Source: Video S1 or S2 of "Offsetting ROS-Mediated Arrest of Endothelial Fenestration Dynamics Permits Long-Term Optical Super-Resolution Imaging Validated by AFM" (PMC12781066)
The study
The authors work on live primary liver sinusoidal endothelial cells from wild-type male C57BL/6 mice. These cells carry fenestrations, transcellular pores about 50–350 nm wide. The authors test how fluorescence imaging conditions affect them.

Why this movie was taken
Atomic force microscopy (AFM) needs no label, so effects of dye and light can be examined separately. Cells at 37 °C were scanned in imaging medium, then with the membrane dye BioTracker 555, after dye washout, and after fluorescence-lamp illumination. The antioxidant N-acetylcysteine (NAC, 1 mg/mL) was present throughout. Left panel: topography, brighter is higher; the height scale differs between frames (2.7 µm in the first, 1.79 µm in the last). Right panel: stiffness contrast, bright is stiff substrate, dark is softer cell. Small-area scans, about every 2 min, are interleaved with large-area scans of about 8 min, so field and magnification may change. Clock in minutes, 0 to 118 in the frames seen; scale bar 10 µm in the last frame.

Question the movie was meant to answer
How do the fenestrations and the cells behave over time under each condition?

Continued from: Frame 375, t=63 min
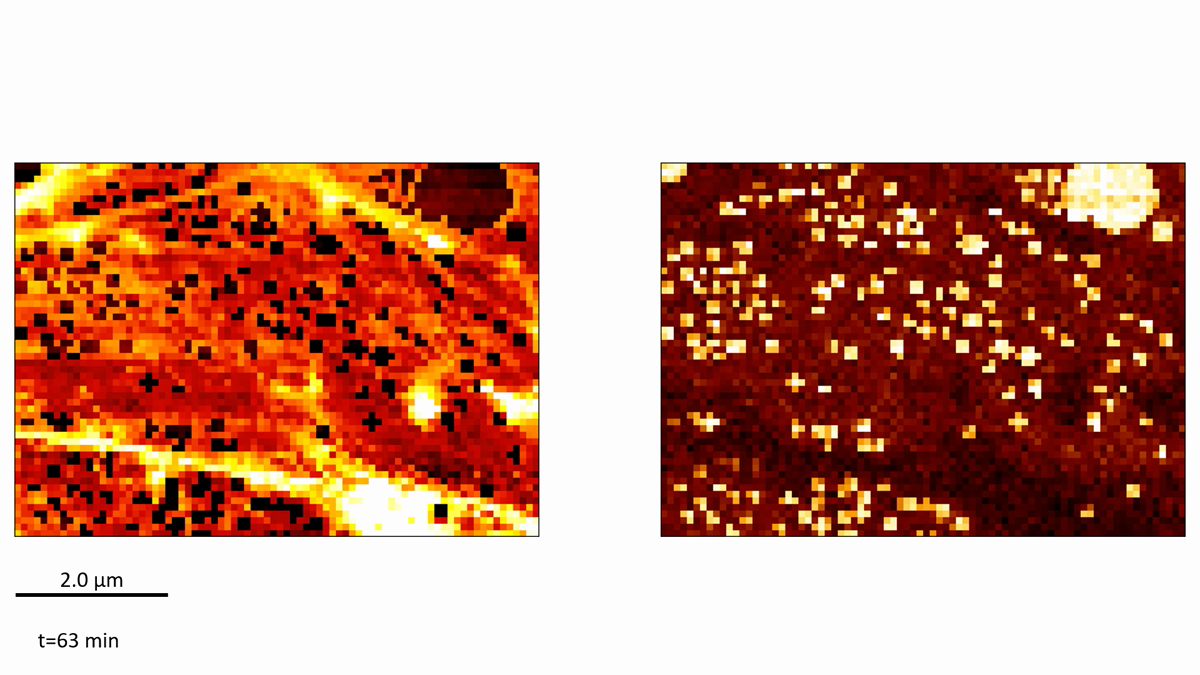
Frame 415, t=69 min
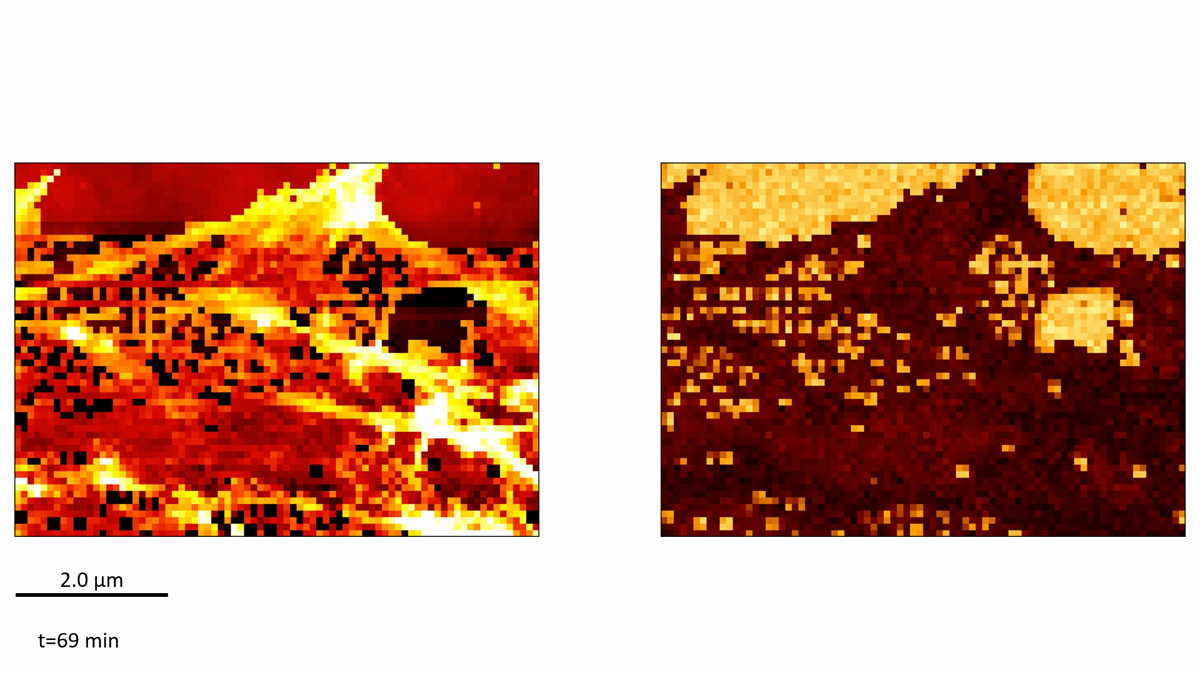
The cell is pulling this part of its sheet inward and bunching it up, the clearest contraction so far. The smooth gap and its bordering sieve plate move about 1.6 µm while the small tall body barely shifts, halving their separation from about 2.8 to 1.4 µm, so drift alone cannot explain this. Most of the displacement falls between 65 and 67 min, and bare substrate follows behind as two large openings with a tall strut between them. Actomyosin tension is the likely motor: the diagonal ridge thickens and joins the tall body at a branched node by 69 min.

Fenestrations survive in a crowded plate on one side and beside the gap, but vanish from most of the compressed sheet near the node, through closure or folding into thicker cytoplasm. The gap stays close to 1.0–1.2 µm² until 67 min and is about a third smaller by 69 min, arguing against pore merging here; it probably entered the field by movement. No lamp exposure has been marked so far, so light is an unlikely cause, but a delayed effect of dye or rinsing remains possible.

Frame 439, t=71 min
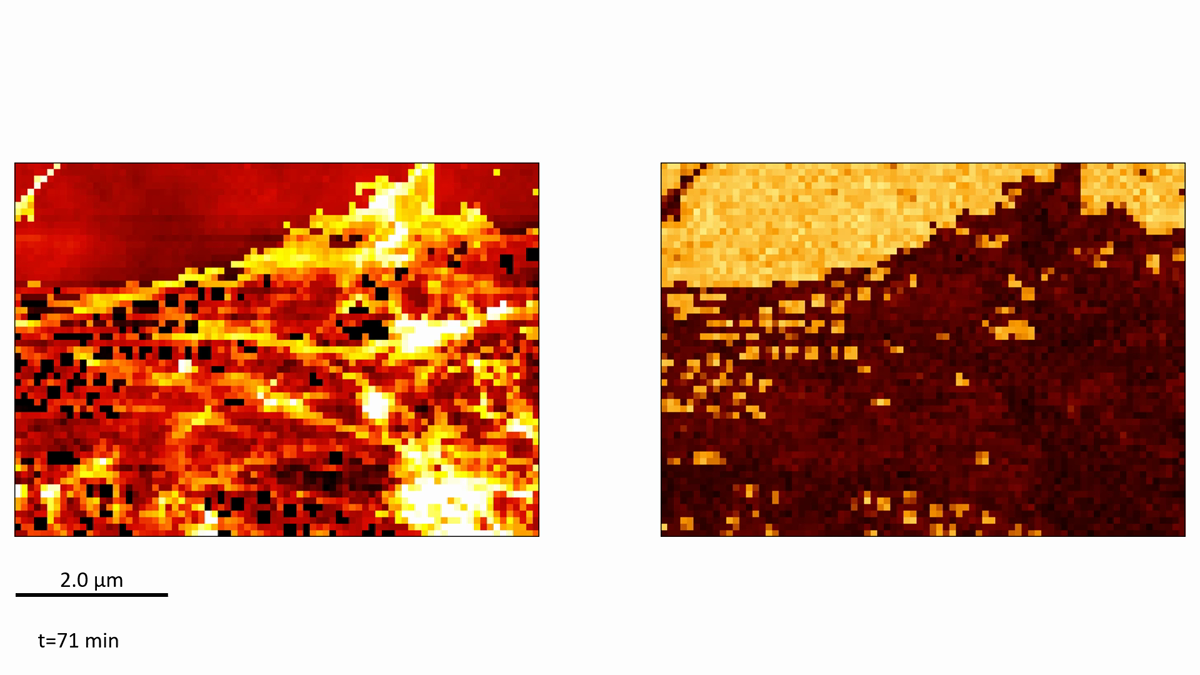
The cell closes its micrometre-wide internal gap within about one to two minutes, while its margin keeps drawing inward. At 69 min the gap was about 1.2 µm wide. By 70 min soft, uneven cytoplasm occupies its place, although the adjacent opening moves only about 0.2 µm, so the gap did not simply leave the field. In other endothelial cells, actin-rich membrane can close such tunnels within minutes; here, contraction could also have squeezed the gap shut or folded sheet over it.

The long free edge retreats about 0.5–0.6 µm by 71 min, yet the sieve plate deeper in the cell barely moves, which indicates compression rather than shared drift. A broad tall mound now sits near that deeper plate, probably cytoplasm and actin gathered from the branched node. Fenestrations disappear from the middle of the sheet and thin out beside the former gap, but persist in the plates near the margin and deeper in the cell. One irregular stiff patch about 0.5 µm wide at 71 min may be merged pores. No illumination is marked, so light cannot be assigned as the cause.

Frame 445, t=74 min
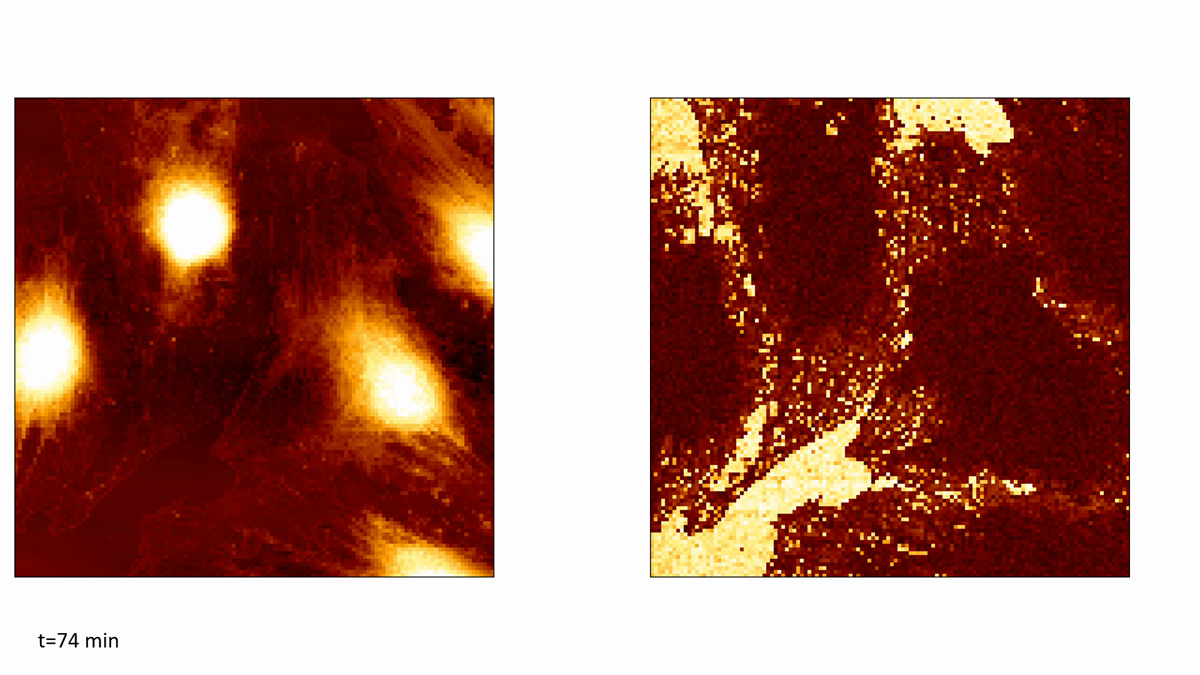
The cells have drawn back their margins since the start, yet they still form a thin, spread layer at the tissue scale, with no general collapse. This is a large scan, so the changed view is not an event. Five nuclear mounds, three cut by the field edge, still rise above flat cytoplasm crossed by long, straight ridges, probably actin bundles under tension.

Bare substrate now covers about 8–9% of the area shared with the first scan, against about 4% then. The narrow, elongated gap of the first scan has become a broad, sharp-edged opening that merges with bare ground on one side, and another opening has widened between cells on the far side of the layer. The edge retreat seen close up at 65–71 min probably contributed to the first. All of this precedes any marked lamp exposure, but dye, rinsing, repeated scanning and time in culture cannot be told apart.

Stiff points crowd along the thin margins and fan out in rows beside the broad opening, while the thick nuclear regions lack them. This fits sieve plates in thin peripheral cytoplasm between actin bundles, although at this sampling small gaps look the same. Because such a scan takes about 8 min, its parts are not simultaneous.

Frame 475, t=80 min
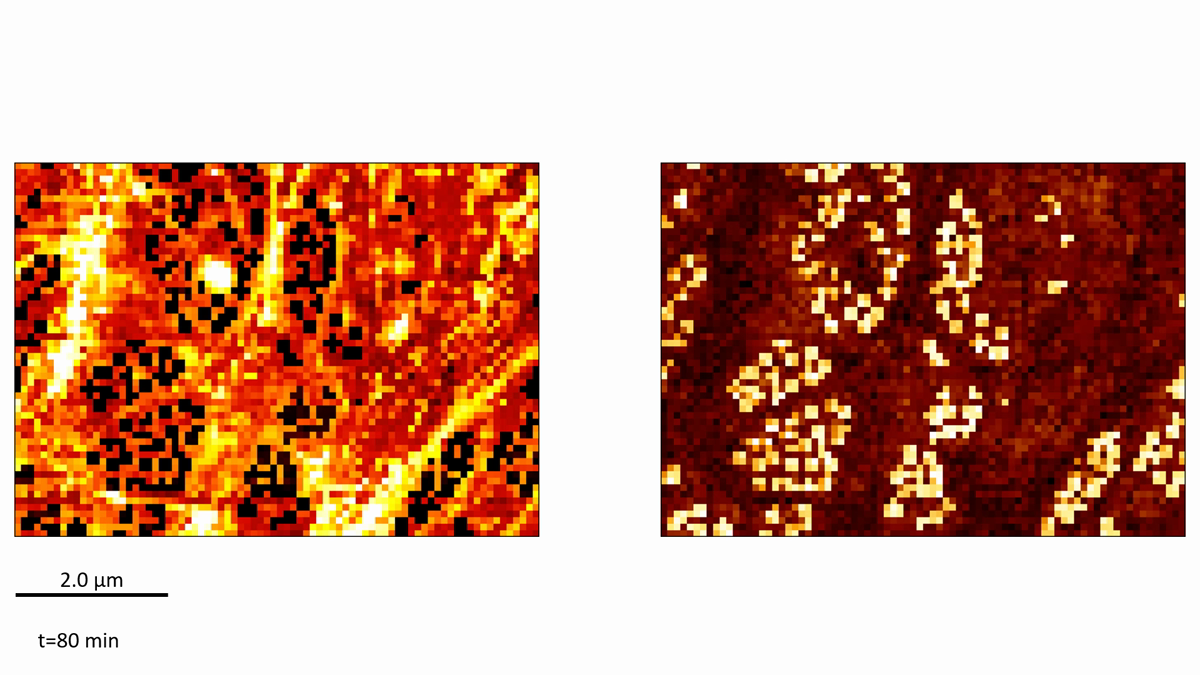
Six minutes on, the cell still holds open, well-organised sieve plates about 27 minutes after the rinse, so the earlier contraction and local pore loss have not spread to all of its sheet. A new small scan, about 7 by 5 µm, sits just beyond the broad opening. It shows that the stiff points fanning out there at 74 min are, in this patch, mostly clustered fenestrations rather than small gaps. Pits one or two pixels wide, about 0.1–0.2 µm, match stiff points closely, as expected of pores reaching the substrate.

The pores are compartmentalised. Tall linear ridges, probably actin bundles, separate the plates, and a broad neighbouring strip has almost none. One plate encircles a soft, tall spot about 0.4 µm wide, perhaps a vesicle or actin knot; a single scan cannot show whether it makes or removes pores.

This patch cannot be matched securely to the contracting one, so its intact plates are not evidence of recovery. The surrounding large scan is reused, and no illumination is marked.

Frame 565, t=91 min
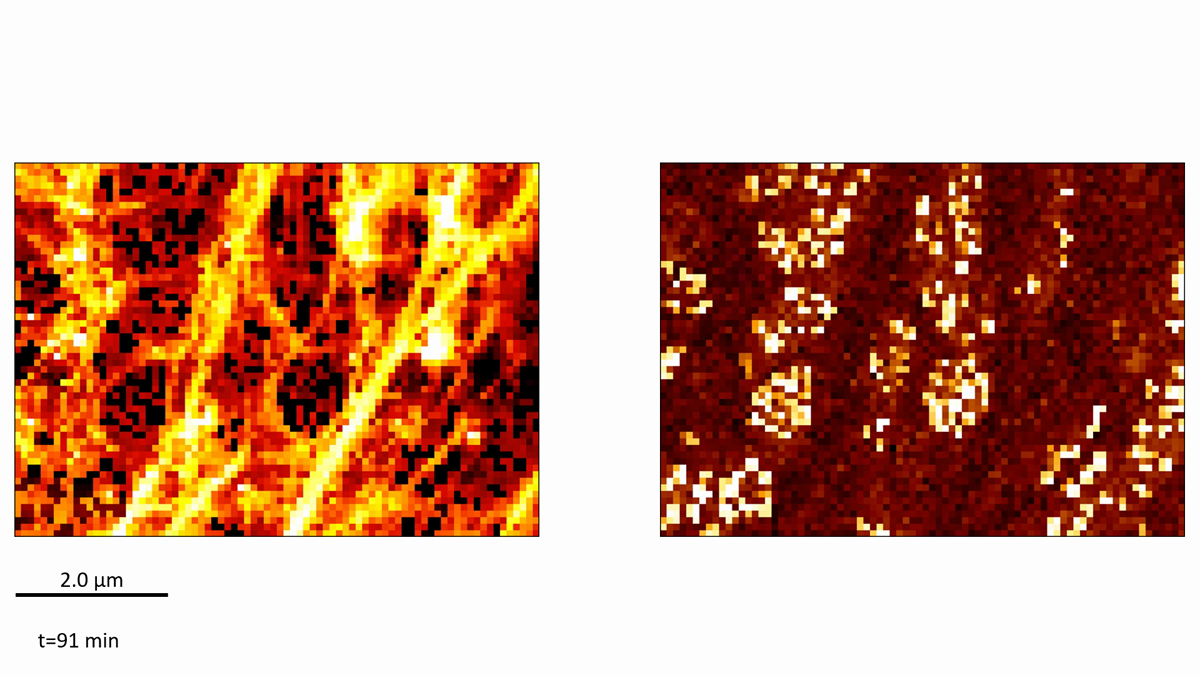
The cell is reorganising its sieve plates around moving struts while keeping them perforated, both before and after the first lamp exposure, which is marked at 85 min. The soft, tall spot is gone by 81 min, and stiff points fill the centre of its ring plate by 84 min. The spot therefore did not destroy the plate; pores may have formed there or moved inward, though a vesicle or actin knot could also have covered existing ones.

Beside that plate, a broad, tall arm appears within about a minute. Its highest part shifts along the arm until about 85 min, then it slims into a long ridge by 89–91 min. Cytoplasm or vesicles may have moved along it as actin regrouped. The diagonal bundle becomes more continuous from 89 min, a few minutes after the light.

The plates reshape alongside: one narrows from roughly 1.6 to 1.2 µm before the exposure and to about 0.9 µm by 91 min, and neighbouring clusters rearrange into a compact round plate. The ring plate loosens again. Stiff points cover about 13% of the patch in the scans just before the light and again at 87–90 min, so the light causes no immediate general pore loss. Bundle tension probably drives the compaction, with some pore closure. The stronger bundle could be a response to light, but the plates were already reshaping, so timing alone does not show it.

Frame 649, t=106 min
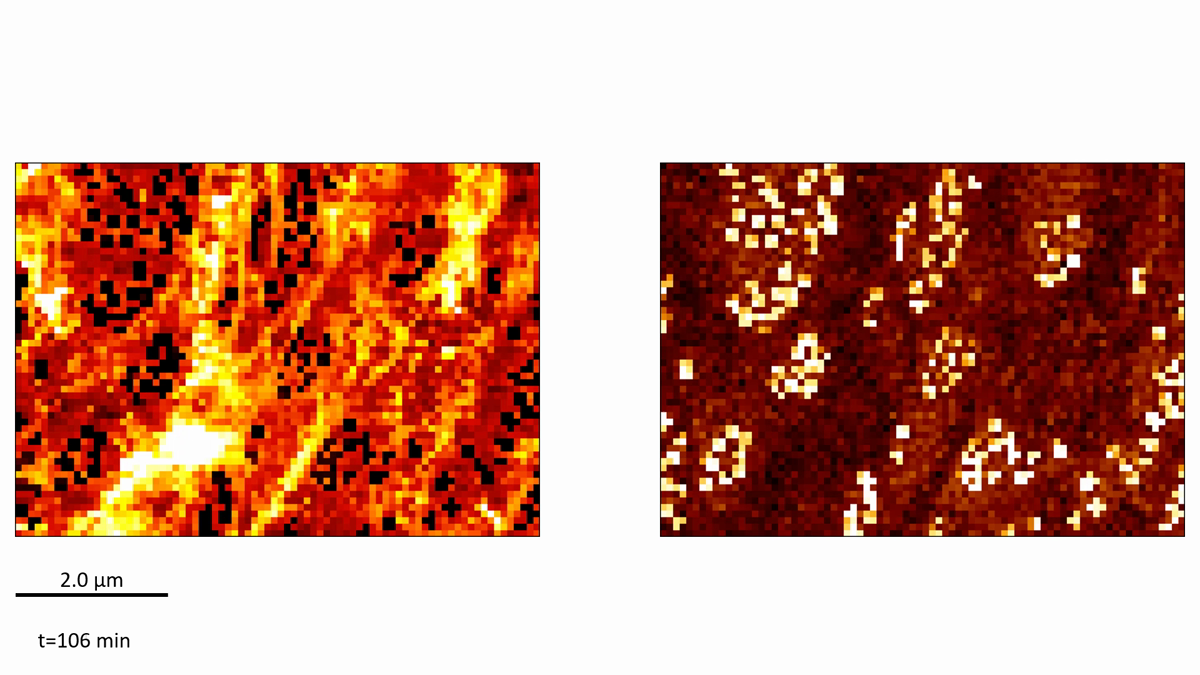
The cell keeps its sieve plates for about six minutes after the second lamp exposure, marked at 100 min, but it now remodels them more slowly. The overlap between one pore map and the next, about 0.45 from 87 to 100 min, rises to about 0.6 by 103–106 min, and the ridges and mounds also hold their places better. Light acting on dye left in the membrane could stiffen or cross-link the sheet and slow its actin, but a framework settling by itself would look similar.

The diagonal bundle, tall and continuous until 95 min, shortens by 96–98 min and is faint by 99 min, so its dismantling follows the first exposure by about 11 min and precedes the second. In the once nearly pore-free sheet beside it, stiff points first appear around 99 min. They become two discrete plates by 100–103 min, matched by deep pits. Local actin disassembly or relaxed tension probably frees thin membrane to perforate, although some pores may have moved in.

The compact round plate shrinks by 96 min, then loosens into an open oval. A tall mound along the other bundle peaks at 98 min, spreads out, and regathers by 103–106 min, probably shifting cytoplasm and actin. No large gaps or collapse follow; NAC may help, but this movie lacks a NAC-free comparison.

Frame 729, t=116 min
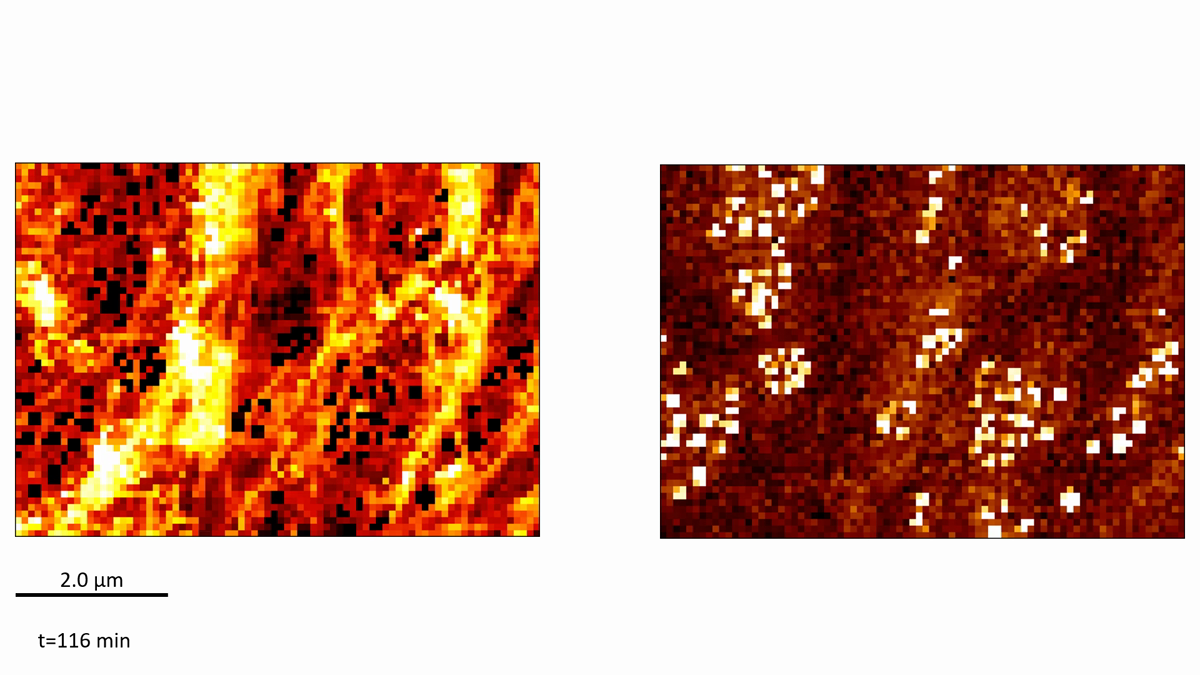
The cell is now losing fenestrations overall, 16 minutes after the second lamp exposure, though it still opens some and no large gaps or retraction appear in this patch. Stiff points cover about 8–9% of the patch by 116 min, down from about 11% at 106 min. The elongated plate between the two main bundles loses about a third of its stiff points by 111 min and over two thirds by 116 min, and the plate below it shrinks by 114–116 min. At 116 min much of the sheet between them is still low but soft, so these pores probably closed or narrowed rather than being buried under thicker cytoplasm. Meanwhile the plate farther along the sheet, compact at 114 min, opens into a rounder patch about 1.2 µm wide.

The framework still reshapes, but more slowly than before the exposure. The mound loosens by 111 min, then by 116 min sits roughly 0.8 µm farther up its bundle, leaving a smaller peak behind. From 111 min, fine struts arch over the expanding plate and join a far ridge that becomes thicker and more continuous, probably through new actin bundling. Pore positions hold unusually steady until about 110 min and then change again at nearly the earlier pace, so the slowing is partial. The order of events fits a mild effect of light, but pores had been thinning since about 91 min, and a worn tip could also miss the narrowest ones.

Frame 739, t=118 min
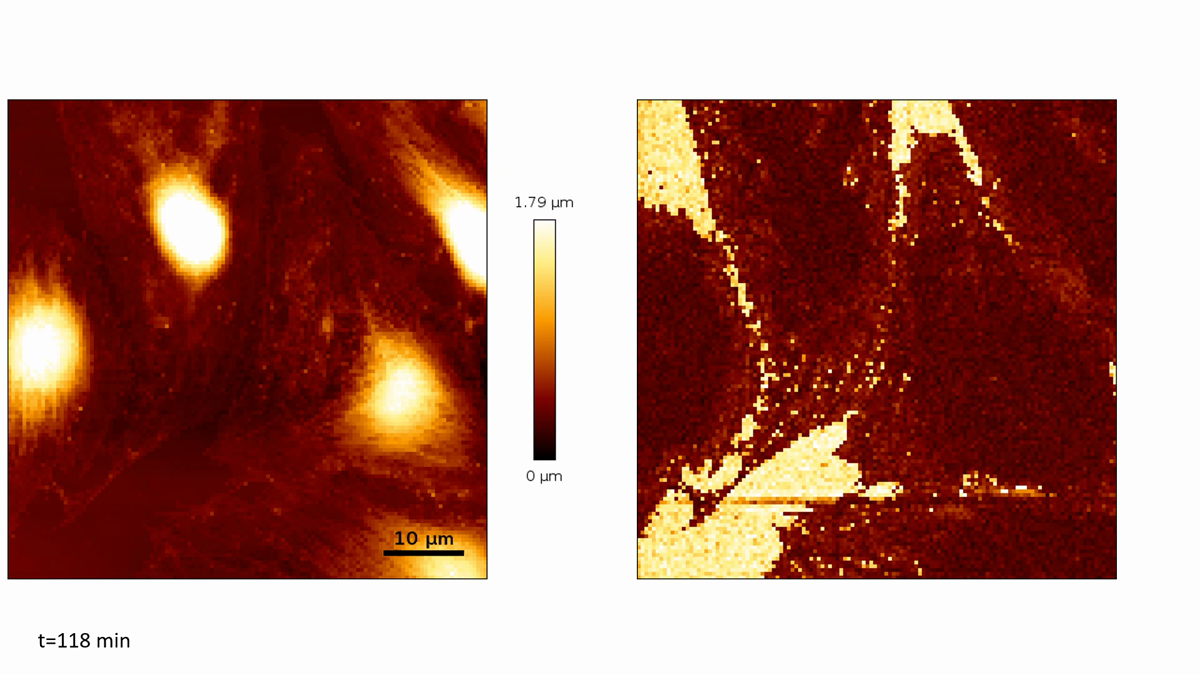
The cells end the record still spread as a thin layer, about 33 and 18 minutes after the two marked lamp exposures, but their thin margins have lost many of their pores. This is a large scan about 60 µm across, so the changed view is not an event. Five nuclear mounds remain, as at 74 min, above broad, soft cytoplasm. Their brightness on a 1.79 µm scale cannot be read as swelling.

Stiff points outside the gaps cover about 2.6% of the area shared with the 74-min scan, against about 6% then. Beside the broad opening, where close-up scans showed mostly fenestrations, they fall by about half, in step with the pore thinning seen there. Elsewhere, some speckled margin is now smooth soft cytoplasm, and some, at one corner opening, has become bare substrate. Pore closure, narrowing below what the tip samples, and a blunter tip could each contribute.

Bare substrate itself changes little overall, at about 9%, because one opening widens while another is partly refilled by soft cytoplasm. A soft, narrow strand, left from a wider strip at 74 min, crosses the broad opening. The cells therefore tolerated dye, washout and light without gross collapse. NAC may have helped, though no NAC-free cells are shown.

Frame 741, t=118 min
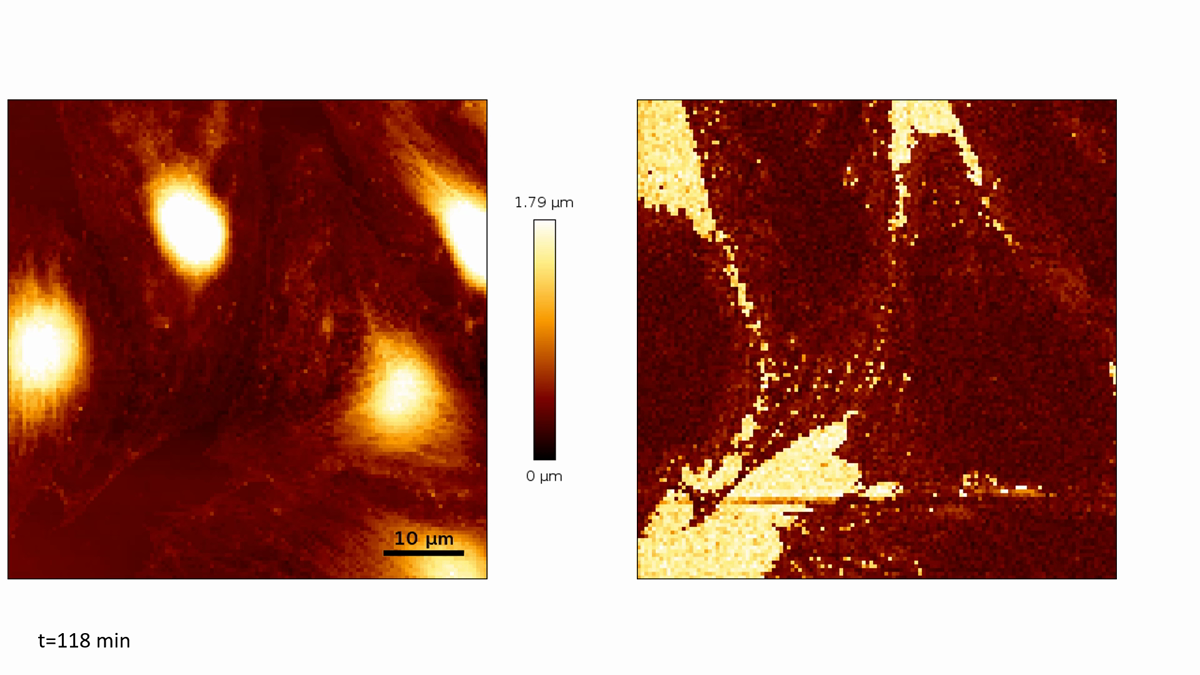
The cells did not visibly change: this is the same 118-minute scan held on screen, so it gives no later time point. It shows the layer still spread about 18 minutes after the second marked lamp exposure, and slower light damage after that would go unseen.

The diagonal soft strand beside the broad opening is matched by a thin raised ridge, so it is probably a real cell process or retraction fibre. The straight, moderately stiff band across the opening follows the scan direction and has no clear height counterpart, so it is probably a scan fault, not cytoplasm closing the gap.

Across the record, the cells stayed spread while their fenestrations turned over locally, before dye as well as after dye and light. That makes actin remodelling the likeliest shared driver. Slower turnover after the second exposure and thinner pore cover at the end are the changes that follow light, but without untreated or NAC-free cells, neither harm nor protection can be assigned.

